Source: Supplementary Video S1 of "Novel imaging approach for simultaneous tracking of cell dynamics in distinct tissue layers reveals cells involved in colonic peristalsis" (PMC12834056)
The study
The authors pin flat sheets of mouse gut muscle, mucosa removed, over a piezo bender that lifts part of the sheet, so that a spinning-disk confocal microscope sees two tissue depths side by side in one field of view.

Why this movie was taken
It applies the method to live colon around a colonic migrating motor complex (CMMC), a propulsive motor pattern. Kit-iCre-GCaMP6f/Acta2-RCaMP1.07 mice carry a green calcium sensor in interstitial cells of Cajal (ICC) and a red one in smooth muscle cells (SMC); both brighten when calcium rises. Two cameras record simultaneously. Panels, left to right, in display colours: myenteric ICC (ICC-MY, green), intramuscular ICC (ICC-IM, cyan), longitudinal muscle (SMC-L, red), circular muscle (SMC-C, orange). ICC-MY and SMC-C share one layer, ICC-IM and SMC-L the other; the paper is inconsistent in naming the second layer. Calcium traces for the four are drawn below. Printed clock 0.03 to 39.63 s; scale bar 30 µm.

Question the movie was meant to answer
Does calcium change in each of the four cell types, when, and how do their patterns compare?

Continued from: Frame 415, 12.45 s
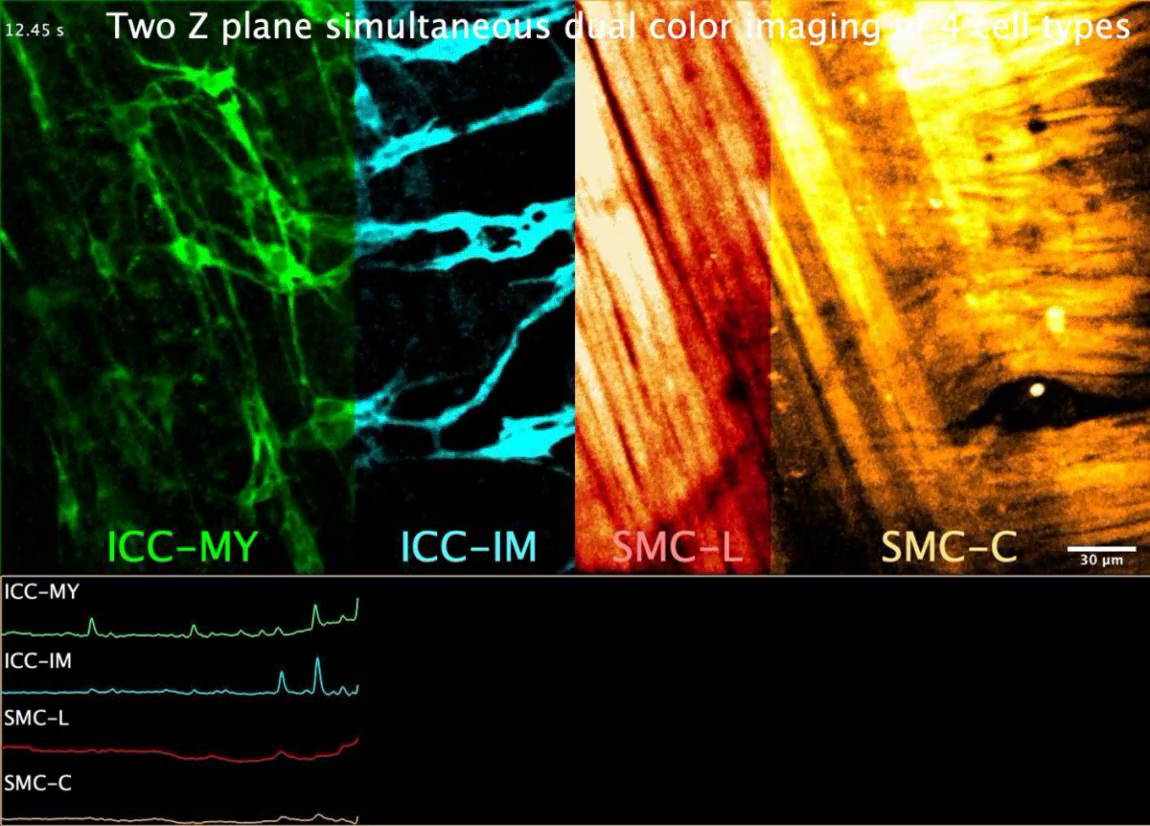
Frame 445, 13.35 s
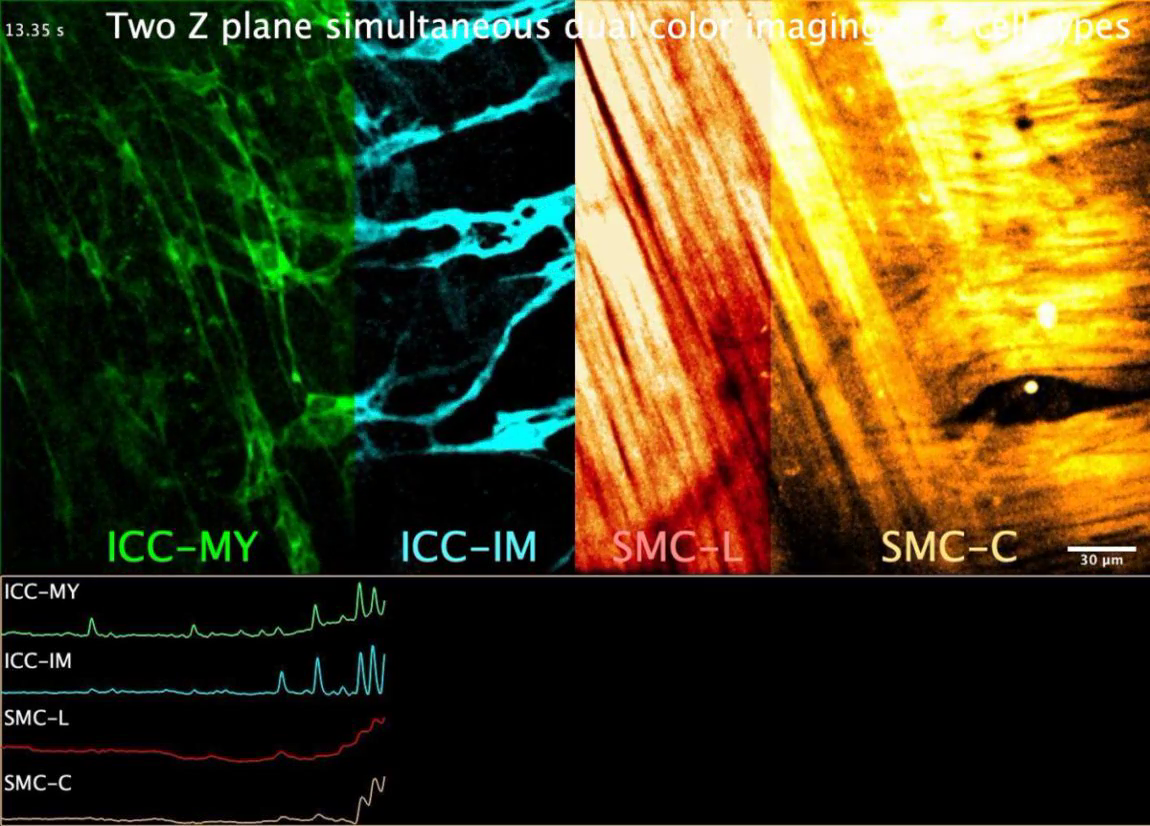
The colon has entered rapid rhythmic excitation, probably the CMMC itself. The ICC pulse under way at 12.45 s is followed by others near 12.9 s and 13.35 s. Successive gaps have shortened from about 1.2 to 0.9, 0.6 and 0.4 s, confirming the quickening. In other work, enteric neurons fire in coordinated bursts at about 2 Hz during propulsion [PMC8355373], so shared neural drive is a good candidate here.

Circular muscle is now strongly recruited: its RCaMP signal climbs steeply, stepping up with each ICC pulse. Longitudinal muscle also steps upward. ICC-IM fall nearly to baseline between pulses, whereas muscle calcium accumulates, probably because entry outpaces clearance, although slower RCaMP decay could contribute.

ICC-MY recover less fully, and their lead is not maintained near 12.9 s, which weakens the idea that they always drive ICC-IM. Circular landmarks shift only about 3–5 µm, and distances along the circular fibers change by less than 1%, so local circular shortening is not evident; the muscle here is probably held at nearly constant length while neighbouring tissue tows it.

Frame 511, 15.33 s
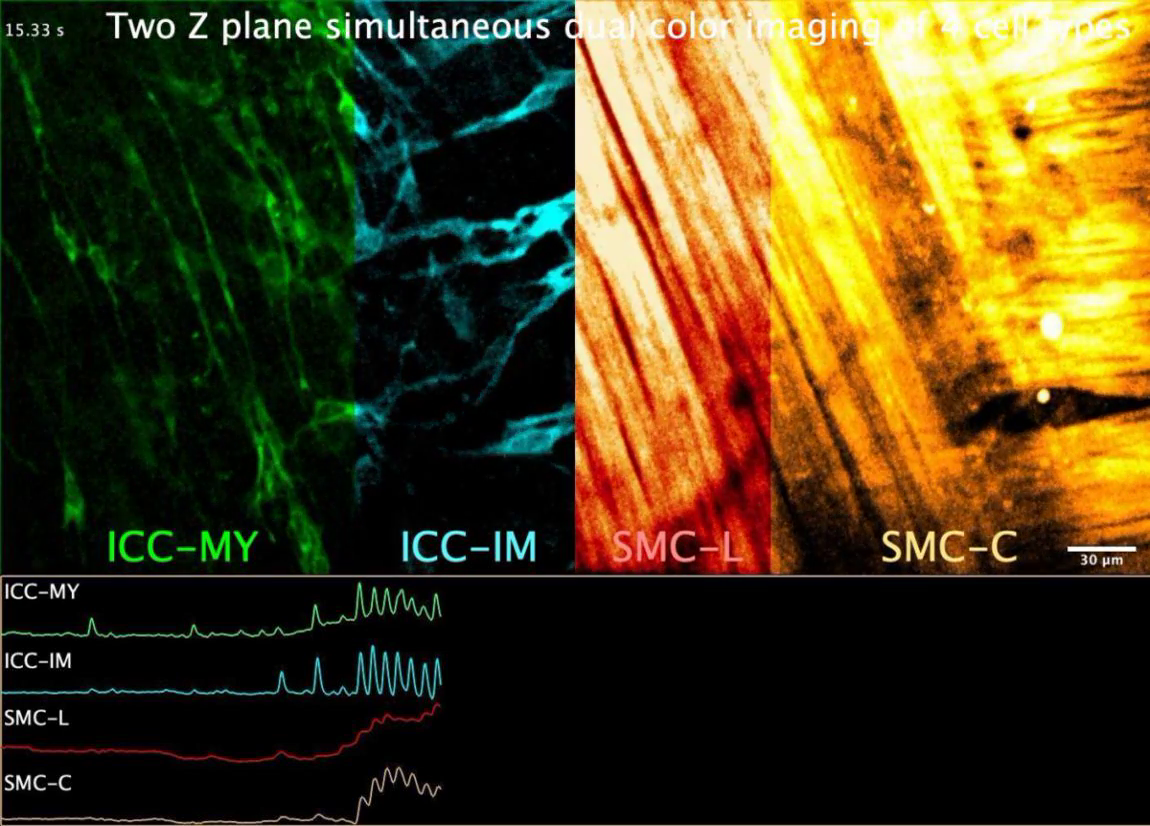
The colon has settled into a steady rhythm: five ICC pulses follow one another about 0.45 s apart, near 2.2 Hz, so the earlier quickening has levelled off. This regularity strengthens the case for a CMMC driven by repeated enteric neural bursts. ICC-IM drop almost to baseline after every pulse and ICC-MY only partly on their trace, perhaps because their calcium clears more slowly.

ICC-MY no longer lead consistently. Near 13.9 s they peak about 0.1 s after ICC-IM; by 15.1 s the two are nearly together again. Shared neural input with variable delays therefore fits better than one fixed pacemaker.

Circular RCaMP peaks near 13.8 s, then declines while still oscillating with each pulse. Partial calcium channel inactivation or potassium channel opening could explain this, but fibers beside the lens-shaped gap are also leaving focus.

Longitudinal muscle ripples too, when the same bundles are followed as they move. It peaks with the pulses near 13.35, 14.7 and 15.1 s but dips through the one near 14.25 s, which circular muscle follows. The layers may therefore receive partly separate excitation. The smoother drawn trace probably reflects bundles sliding through the measured region. Landmarks shift about 3–7 µm, unevenly, without clear circular shortening.

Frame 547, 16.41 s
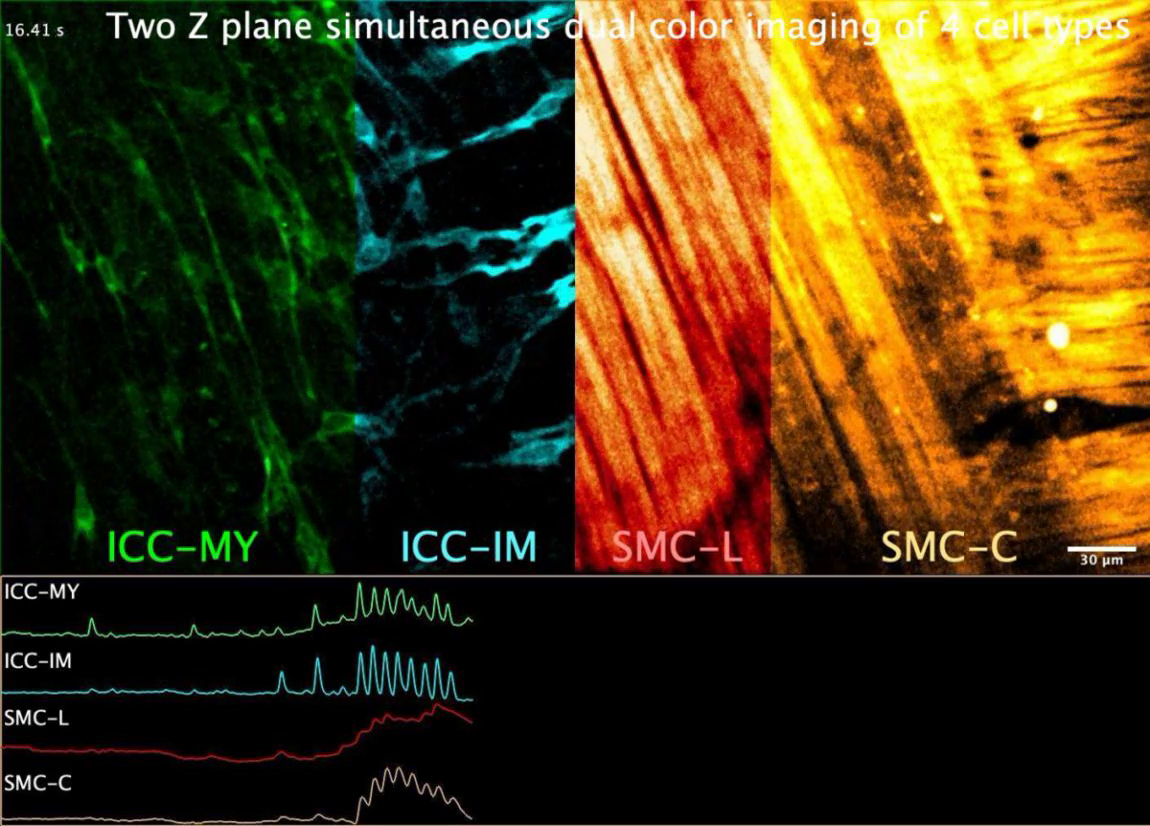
The rhythmic drive is lapsing: both ICC types give one more pulse and then skip a beat. GCaMP6f flashes through the visible ICC-MY at 15.51 s and peaks in ICC-IM near 15.6 s, so ICC-MY lead slightly again. No pulse follows near 16.1 s. ICC-IM stay at baseline on their trace, although some cell bodies look bright at 16.41 s, and the ICC-MY trace shows only a weak bump.

Circular muscle makes a final small step with this last pulse, then its RCaMP falls smoothly almost to baseline. Longitudinal muscle does not step up with it. In bundles followed as they move, RCaMP has been falling since about 15.1 s and has lost most of its rise by 16.4 s, so both layers clear calcium over about the same second. The longitudinal trace stays high mainly because bundles still lie within the measured region. Losing ripple and calcium just as the pulses stop suggests that each pulse had been sustaining calcium entry.

Enteric bursts may have paused or ended; one missed beat cannot distinguish these. Landmarks drift about 5 µm together, with constant spacing, too little to explain the calcium fall.

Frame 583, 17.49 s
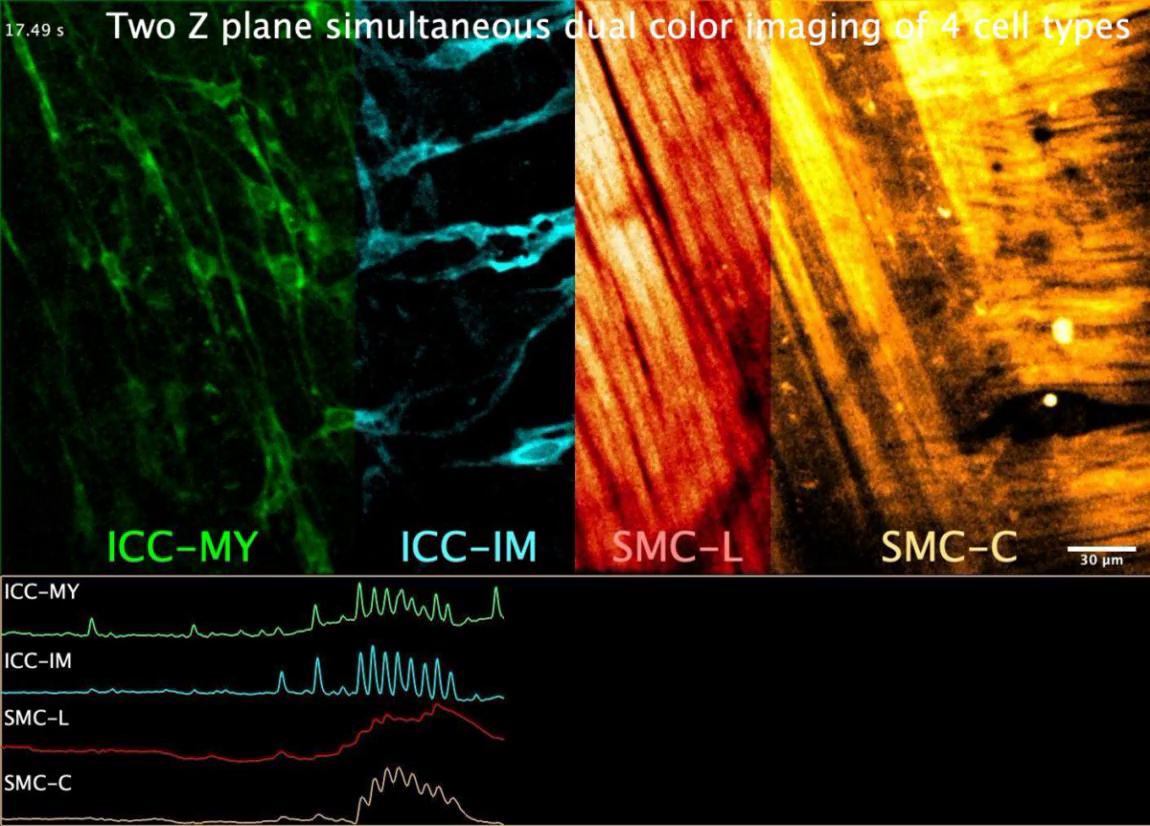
The rhythmic drive has stopped and muscle is recovering, but ICC-MY can still fire as a network. ICC-IM give only a faint bump near 16.55 s, then stay near baseline. At about 17.15 s GCaMP6f flashes strongly through ICC-MY bodies and processes ringing an open space and fades within about 0.3 s. The lower web is out of focus, yet its blurred cells brighten at the same moment, often more than doubling, so the flash is probably network-wide rather than local.

One bright body in the ICC-IM layer beside the ICC-MY border fires with it. That cell lies apart from the long, parallel ICC-IM, so it may belong to the myenteric web.

Longitudinal muscle answers with a small RCaMP rise of about 8%, peaking near 17.2 s on its falling baseline, while circular muscle adds no clear step and keeps settling. Network firing of ICC-MY is thus accompanied by only slight excitation of one muscle layer when ICC-IM stay quiet. A brief neural volley reaching ICC-MY and longitudinal muscle would fit, as would weak coupling between them.

Landmarks shift unevenly, by 2–5 µm, mostly back toward their earlier positions, possibly as strain relaxes.

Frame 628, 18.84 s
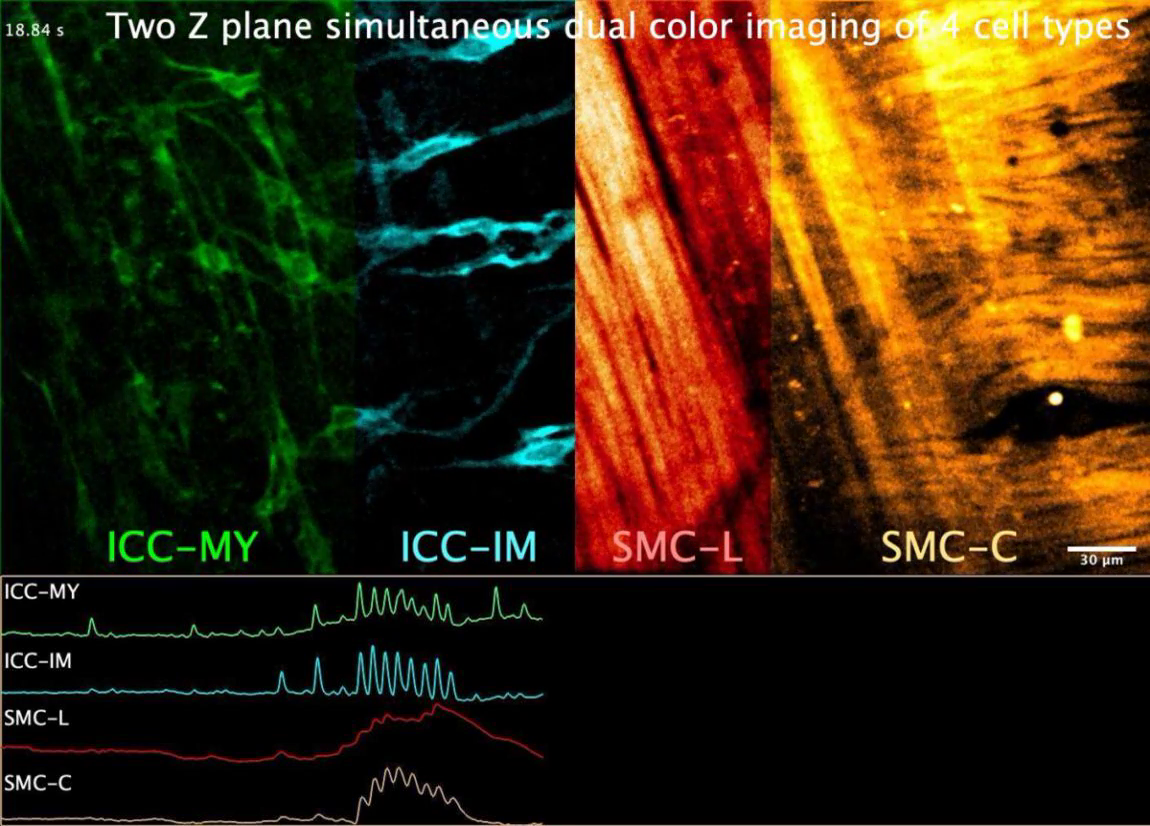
Muscle stays close to rest while ICC-MY fire again without recruiting it. At about 18.1 s the bodies and processes around one open space flash, about 1 s after the last event, and dim by 18.4 s. Blurred cells in the lower web brighten at the same time, some about doubling, so lack of focus probably makes this flash look more local than it is. The body beside the border that fired with the last flash is bright again. Among the long ICC-IM, other cell bodies brighten separately near 18.7 s, out of step with ICC-MY, so their trace only ripples. Intrinsic store release could explain both patterns, though sparse neural input could too.

Neither muscle layer shows a step with the flash. Longitudinal bundles were already near their resting calcium, so the continued fall of their trace, faster after about 18.2 s, mostly reflects motion: the tissue slides about 2 to 7 µm along the circular fibers, and bundles leave the measured region and focus as part of that layer darkens. With muscle calcium low, this looks like passive re-lengthening or pull from elsewhere.

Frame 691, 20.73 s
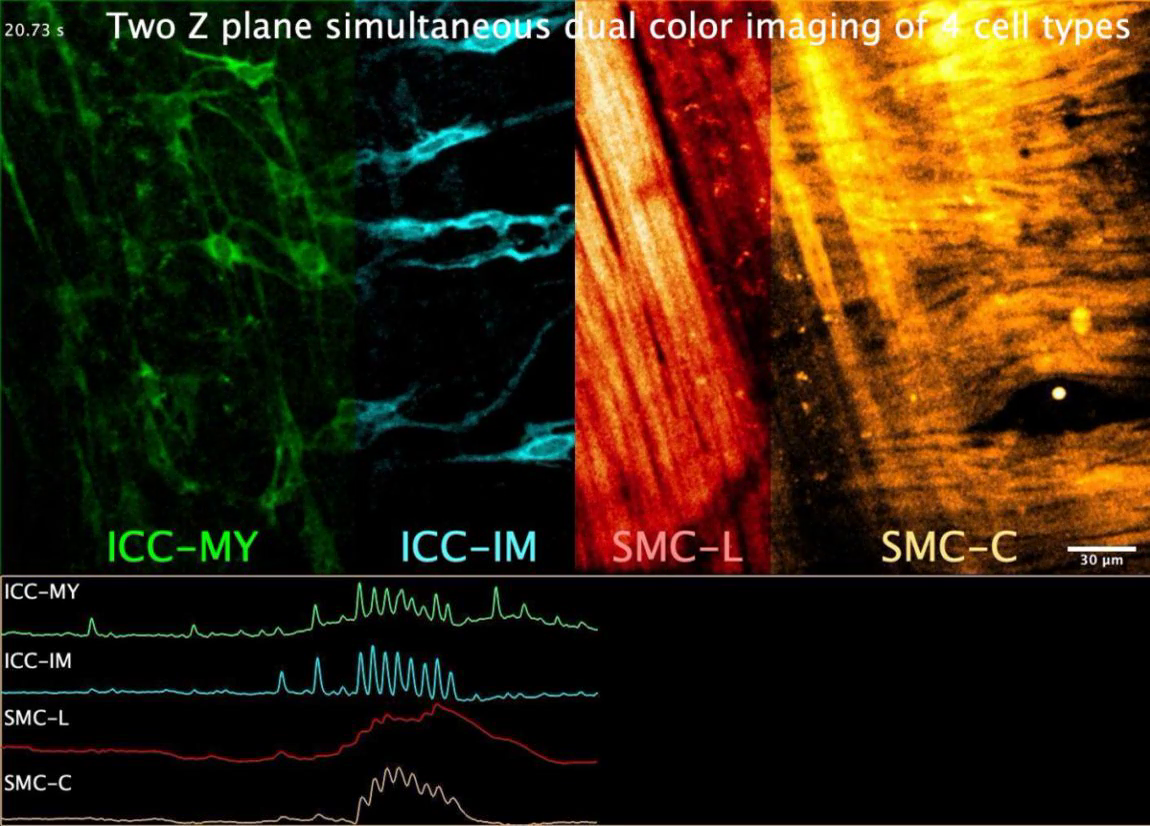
ICC-MY keep firing while both muscle layers stay at rest, so this part of the colon is quiet apart from activity in the web. Bodies and processes around the upper open space flash near 19.3 s and again at 20.1 s, fading by about 20.5 s. Cells of the lower web, still dim because they are out of focus, rise at the same moments, so more of the network takes part than is obvious. With the events near 17.15 and 18.1 s, this makes roughly one flash per second, less than half the CMMC rate. That near-regularity favours intrinsic cycles of store release and refilling, although repeated neural input remains possible.

The bodies beside the border brighten with the flashes in step with ICC-MY, while the long ICC-IM barely change, which again suggests that these bodies belong functionally to the myenteric web. The ICC-MY trace sinks toward its early level.

Circular RCaMP stays flat, while longitudinal RCaMP levels off slightly below where it started, probably partly through focus change. Tissue landmarks still shift unevenly, by about 2–6 µm, without a muscle calcium rise, consistent with continuing passive adjustment.

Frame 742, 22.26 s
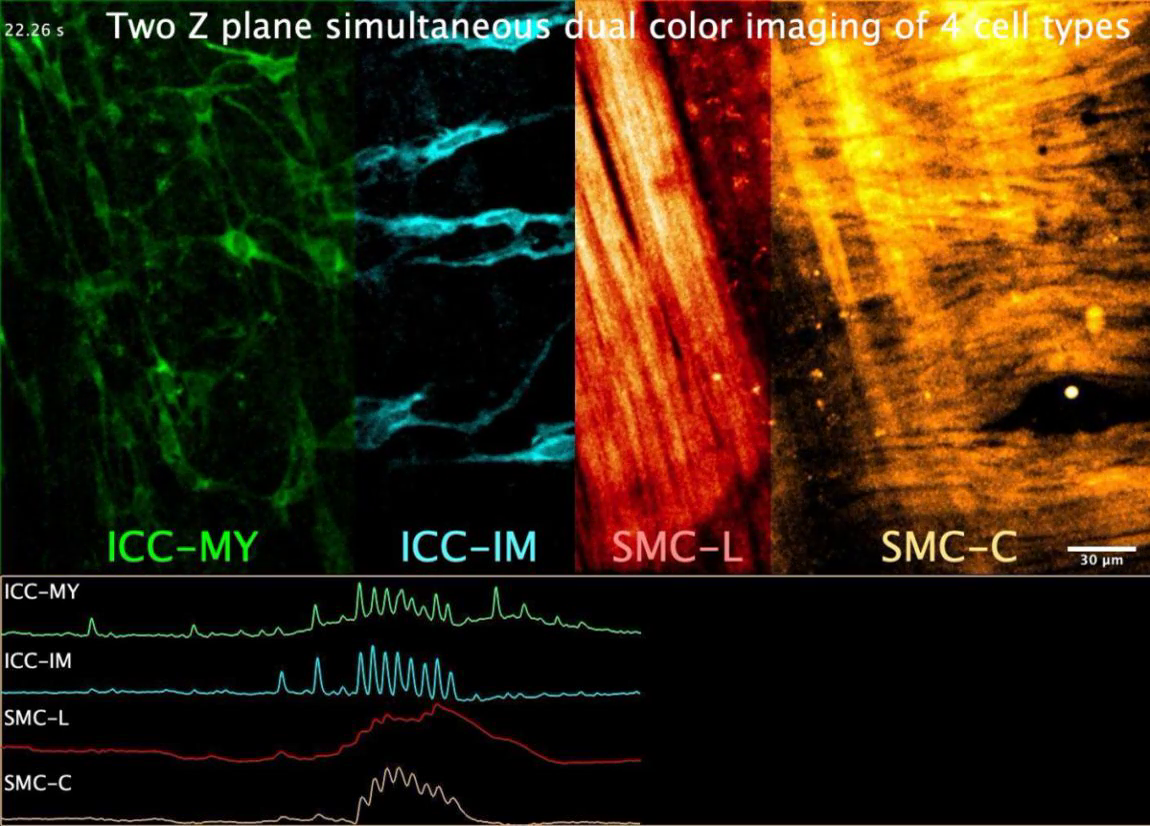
ICC-MY firing weakens for a time while both muscle layers stay at rest. At 21.0 s GCaMP6f rises again around the upper open space and in the blurred lower web, about 0.9 s after the last event but more weakly. At 21.54 s one central body is bright and its neighbours stay mostly dim; at 21.81 s a few bodies brighten slightly. No network flash follows before 22.26 s, and the ICC-MY trace sinks to its early level with no clear peak. Firing confined to one or a few cells favours intrinsic store release over a shared neural volley, with too little spread to bring in neighbours. The long ICC-IM stay near baseline.

RCaMP is flat in both muscles, yet all layers slide steadily by about 5 to 8 µm along the circular fibers, with landmarks at one end moving slightly farther, as the earlier shear unwinds. Passive re-lengthening or pull from muscle outside the field would explain this better than local contraction.

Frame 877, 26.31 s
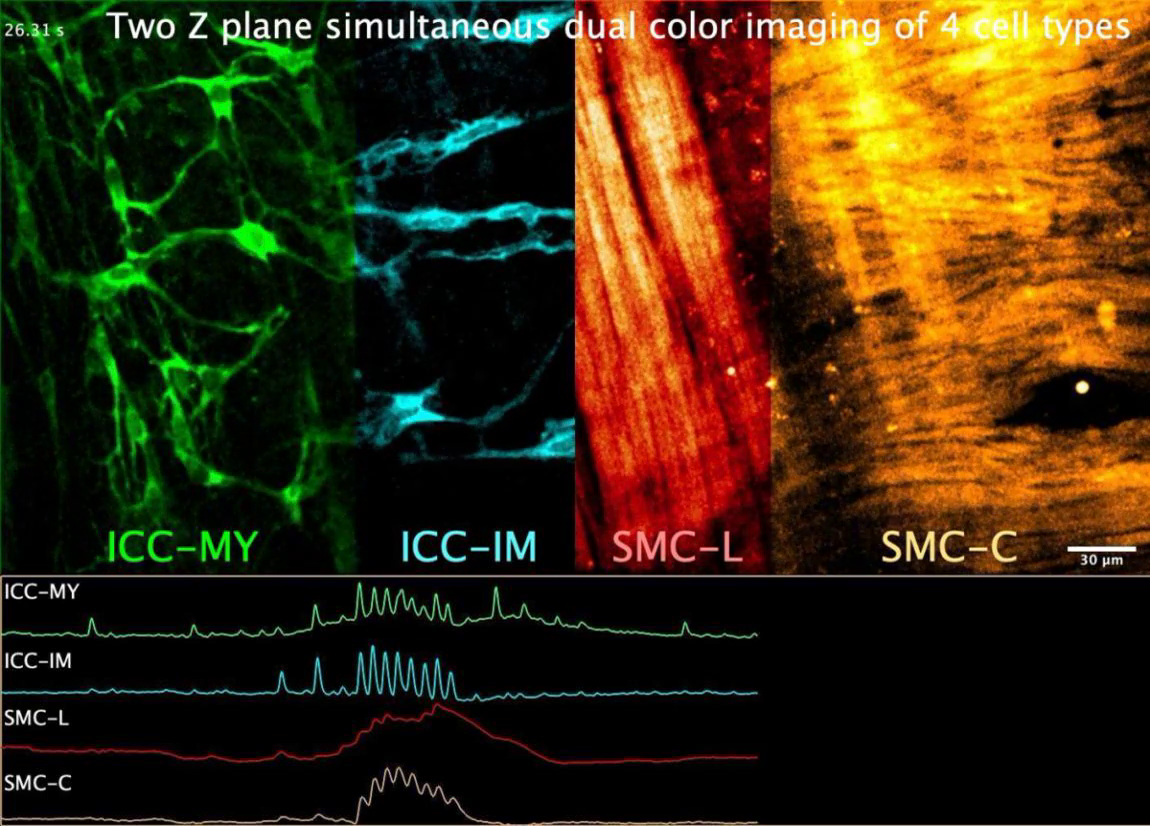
The ICC-MY network fires repeatedly while both muscle layers rest. GCaMP6f brightens in part of the web at 22.6 s, flashes through most of it at 23.7 s, again more weakly at 24.5 s, then widely at 25.05 s. At 26.04 s cells near the upper border and in the lower web fire first, and by 26.31 s the flash fills most of the web. The drawn trace registers mainly the 23.7 s event, so it seems to sample few of these cells. Gaps of about 0.5 to 1.3 s are less regular than during the motor complex. Part of the apparent recovery comes from the lower web returning to focus as the tissue slides back.

The bodies beside the border brighten with these flashes, and one lower ICC-IM body also lights at 26.31 s, while the other long ICC-IM change little. The staggered start at 26.04 s fits cell-to-cell spread, whereas the near-synchrony of other flashes could equally reflect neural input favouring ICC-MY.

RCaMP stays flat in both muscles even during the largest flashes, so strong ICC-MY firing does not by itself raise muscle calcium detectably here. The passive slide along the circular fibers, about 4–6 µm, largely stops by 25 s.

